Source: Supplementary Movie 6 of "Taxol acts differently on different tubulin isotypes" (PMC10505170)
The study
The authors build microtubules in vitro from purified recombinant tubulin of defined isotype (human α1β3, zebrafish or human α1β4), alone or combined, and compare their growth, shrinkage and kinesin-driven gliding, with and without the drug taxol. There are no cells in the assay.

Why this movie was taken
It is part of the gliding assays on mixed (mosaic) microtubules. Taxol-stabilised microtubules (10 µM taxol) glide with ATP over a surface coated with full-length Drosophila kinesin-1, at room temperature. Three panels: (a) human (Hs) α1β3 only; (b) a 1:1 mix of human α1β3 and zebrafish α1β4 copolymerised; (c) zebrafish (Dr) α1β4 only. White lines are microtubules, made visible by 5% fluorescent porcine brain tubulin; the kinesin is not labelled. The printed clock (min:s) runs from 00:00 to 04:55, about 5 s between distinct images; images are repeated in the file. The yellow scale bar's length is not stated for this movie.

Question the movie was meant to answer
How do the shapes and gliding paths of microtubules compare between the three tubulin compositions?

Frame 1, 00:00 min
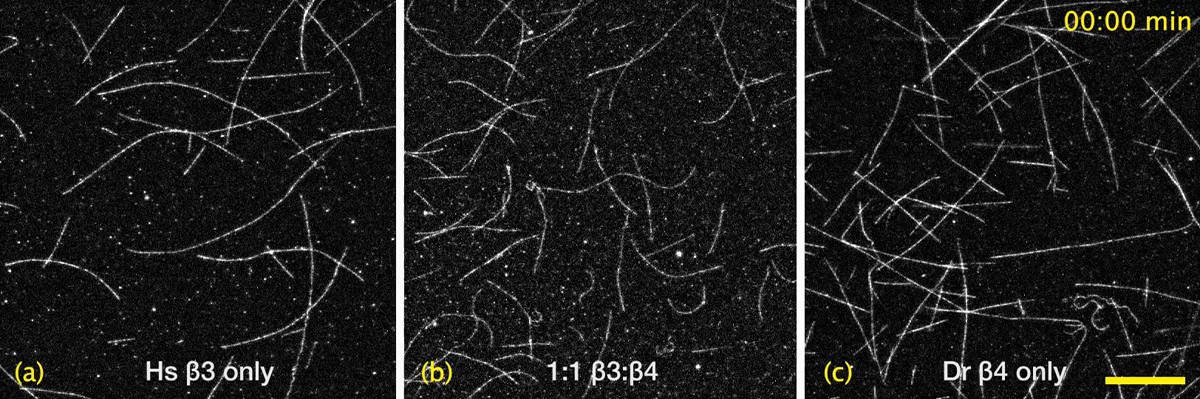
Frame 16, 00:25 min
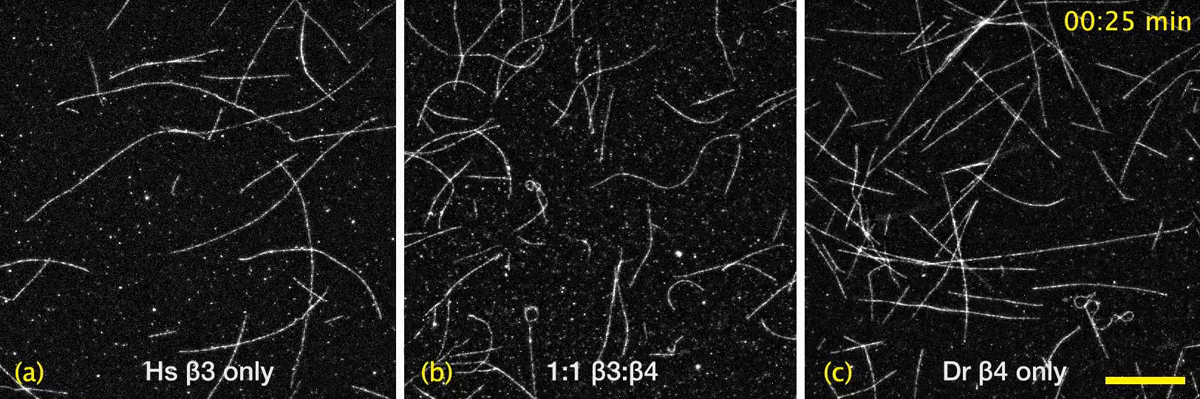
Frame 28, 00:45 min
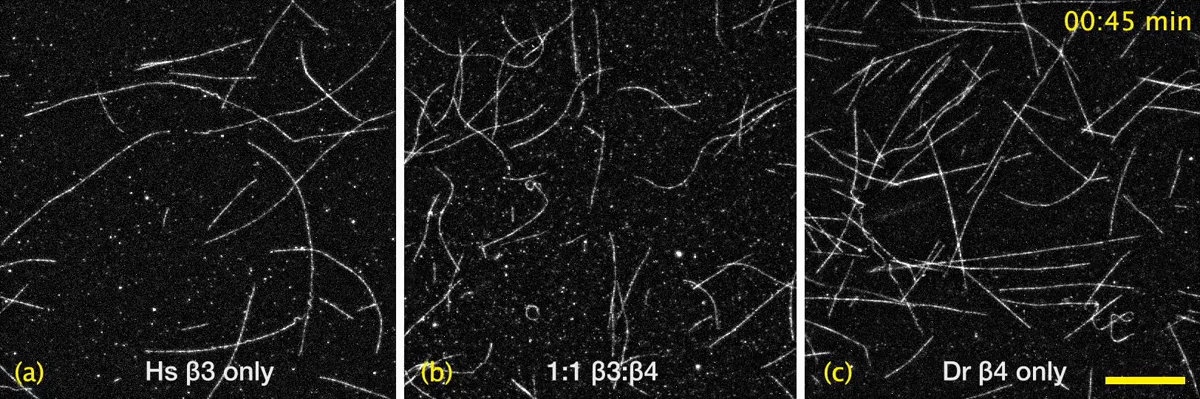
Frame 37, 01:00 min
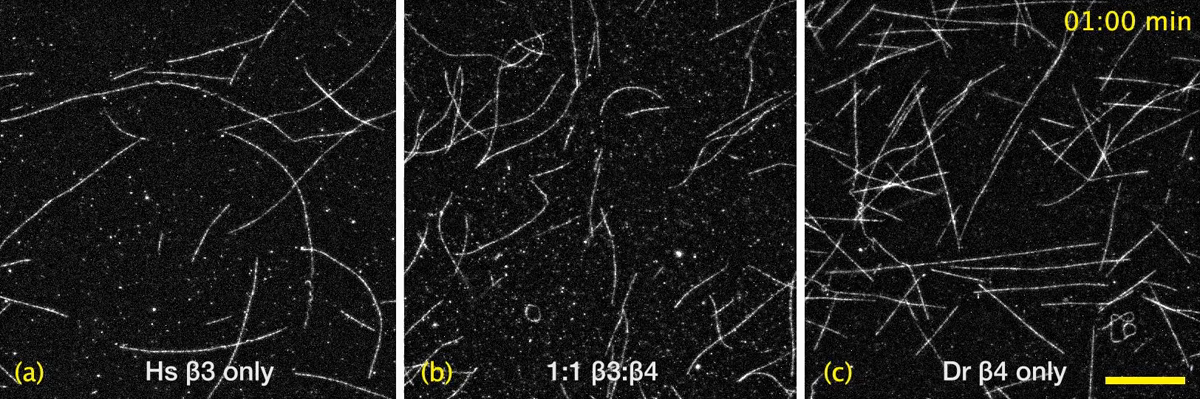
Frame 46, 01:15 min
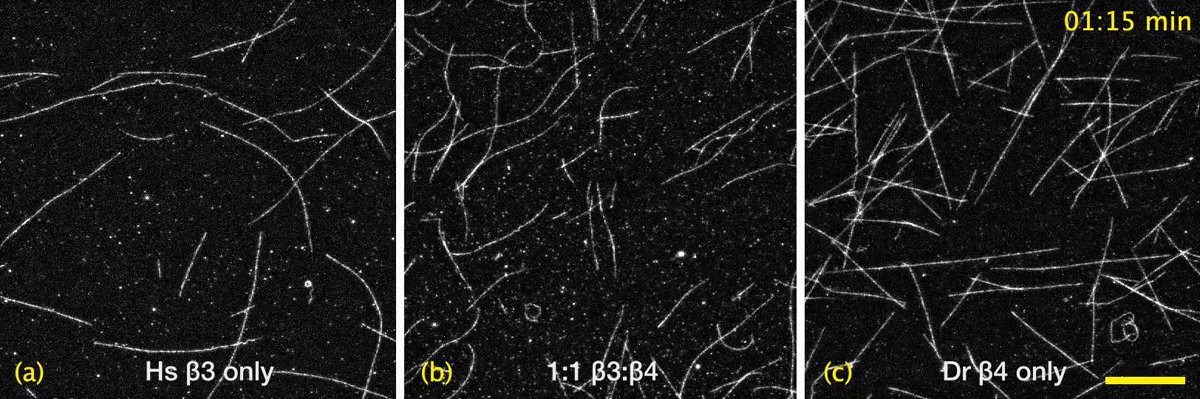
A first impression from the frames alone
Tiny, very flexible rings recur next to long filaments or their ends in every composition, perhaps as pieces shed from the lattice. The α1β3 curl appears where a long filament's tail leaves a crinkled piece behind. A mosaic ring opens beside a longer filament at 00:10, another winds up in line with a long filament at 04:35, and the α1β4 coil sends out an extension ending in a tiny ring. The rings are far tighter than the paths of ordinary neighbours and several are faint. I infer one class of object, possibly partial tubes or protofilament bundles split off by motor force. Overlap with separate short filaments pinned at one end remains possible, and no split is directly resolved.

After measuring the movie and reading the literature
Tiny microtubule rings mostly lack visible shedding
Of four tiny-ring events named in this gliding movie, one comes off a longer microtubule, two form from filaments already visible on their own, and one is there from the first image, so a shared origin by shedding is not shown.

What is missing comes first. Lengthwise splitting needs a protofilament count or electron microscopy, and pinning needs a view of the motors or surface. Neither can be had from this movie, so both mechanisms stay untested.

Tiny rings are really there in all three panels, with radii of about 0.8-1.9 µm if the bar is 20 µm. The first reader named four ring events and proposed one class of object shed from longer filaments. Only 1 of 4 is seen coming off a longer filament.

That one is in α1β3. The rear of a long filament crinkles, a gap opens at 01:00, and the rear piece coils. The piece was the trailing part of that filament, near 0.7 as bright as the front before the gap. The departing tail is dim too. This fits a transverse break at a lattice change, or two end-joined filaments parting; a short lengthwise split is not excluded.

Two of the four form from filaments seen beforehand. The 04:35 mosaic ring starts as a separate short filament that crosses the long one and winds up beyond it. The α1β4 ring at 02:30 is the leading end of a coil that is a free filament from the first image. The fourth, the mosaic ring placed at 00:10, is already curled at 00:00, so its origin is unseen.

Brightness and speed partly separate full from split microtubules. The α1β4 coil is about 0.9 as bright as straight neighbours and moves about 10 px per 5 s against 11 for panel c; published split bundles had half the intensity and about 0.56 of the speed. A second trace gave the coil 7-11 px. Against my reading, the 04:35 filament was only 0.56-0.75 of neighbours in one frame, and the mosaic ring ranged from 0.5 to 1.4 of neighbours, so those two cannot be settled. Pinning does not explain the coil, whose head roams freely.

One filament in Movie 4 breaks mid-length and its rear part winds into a ring; Movie 5 gave none in sampled frames.

The paper does not discuss rings in the passages read, though Fig. 4h and 4i show a ring and a curl; Fig. 5 adds only speeds. The nearest paper, PMC5175155, already reports kinesin-driven splitting, small rings and breakage. What is left is their appearance with recombinant isotypes. I put whole or nearly whole filaments plus one break at 0.55, and lengthwise splitting for at least one ring at 0.3.

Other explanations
(a) Protofilament bundles split lengthwise by kinesin for at least one of the four rings, about 0.3. For: tight curvature; dim α1β3 rear piece and dim front tail; 177 in frame 160 for the 04:35 filament; mosaic ring down to about 0.5 of one neighbour. Against: coil speed and intensity near full; no ring was seen peeling off a parent that then stayed dimmer alongside it; the mosaic ring stays visible for minutes, though its box total varies from 11189 to 19819 and is contaminated by passing filaments, where published bundles had half-lives of 30-90 s. (b) The α1β3 filament was two filaments joined or gliding end to end, the rear with a thinner lattice, about 0.3 for that event. For: dim rear well before the gap; spontaneous end-to-end joining described in the Methods for segmented filaments left overnight. Against: these were not prepared that way, and no junction is resolved. (c) Pinning or obstruction at the front, about 0.4 for the 04:35 and α1β3 rings: bright spots lie near the 04:35 ring, but the surface is not seen. It fails for the coil. (d) Artefact of repeated images, drift or saturation, below 0.02. (e) An intrinsically curved or softened lattice: possible for the coil, untested.

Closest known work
Nearest, opened: PMC5175155. Kinesin-1 splits taxol microtubules lengthwise into tightly curved gliding bundles that form small rings; splitting from ends, tails and rarely the middle; transverse breakage is called common. Same: taxol microtubules on surface kinesin-1, including full-length Drosophila kinesin, small rings. Different: brain tubulin, 50±14% intensity, about 0.56 of parent speed, 30-90 s half-lives, mean radius 0.23 µm. PMC5522458 (opened): AFM of gliding microtubules splitting into single protofilaments, no curling seen. PMC13159159 (opened): anchored unstabilised microtubules buckle, loop and break on kinesin. PMC12056559 (not opened, search listing): simulated pinned filaments on motors. Left as new: only that rings and a break also occur with recombinant single-isotype and mosaic tubulin.

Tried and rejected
Ridge-skeleton intensity missed the curl and favoured bright stretches; replaced by traced paths. The first front-tail fit was contaminated by the ring; the refit gives 7.8 px per image, but points 13-20 alone give 9.0, so co-moving values near the junction are approximate. Straight-filament speed references in a check failed because of crossings; a whole-panel tip measure replaced them. It shortens curved steps, and its a-panel 'rear piece' values are in fact the front piece's tail. My earlier claim that most rings were snagged separate filaments was too wide: separate formation is seen for 2 of 4, and the coil's head is free. Movie 4 frame 9 is abnormally dim and was not used; a dip near the later break in frame 10 (about 300 against 500) is absent in frame 11.

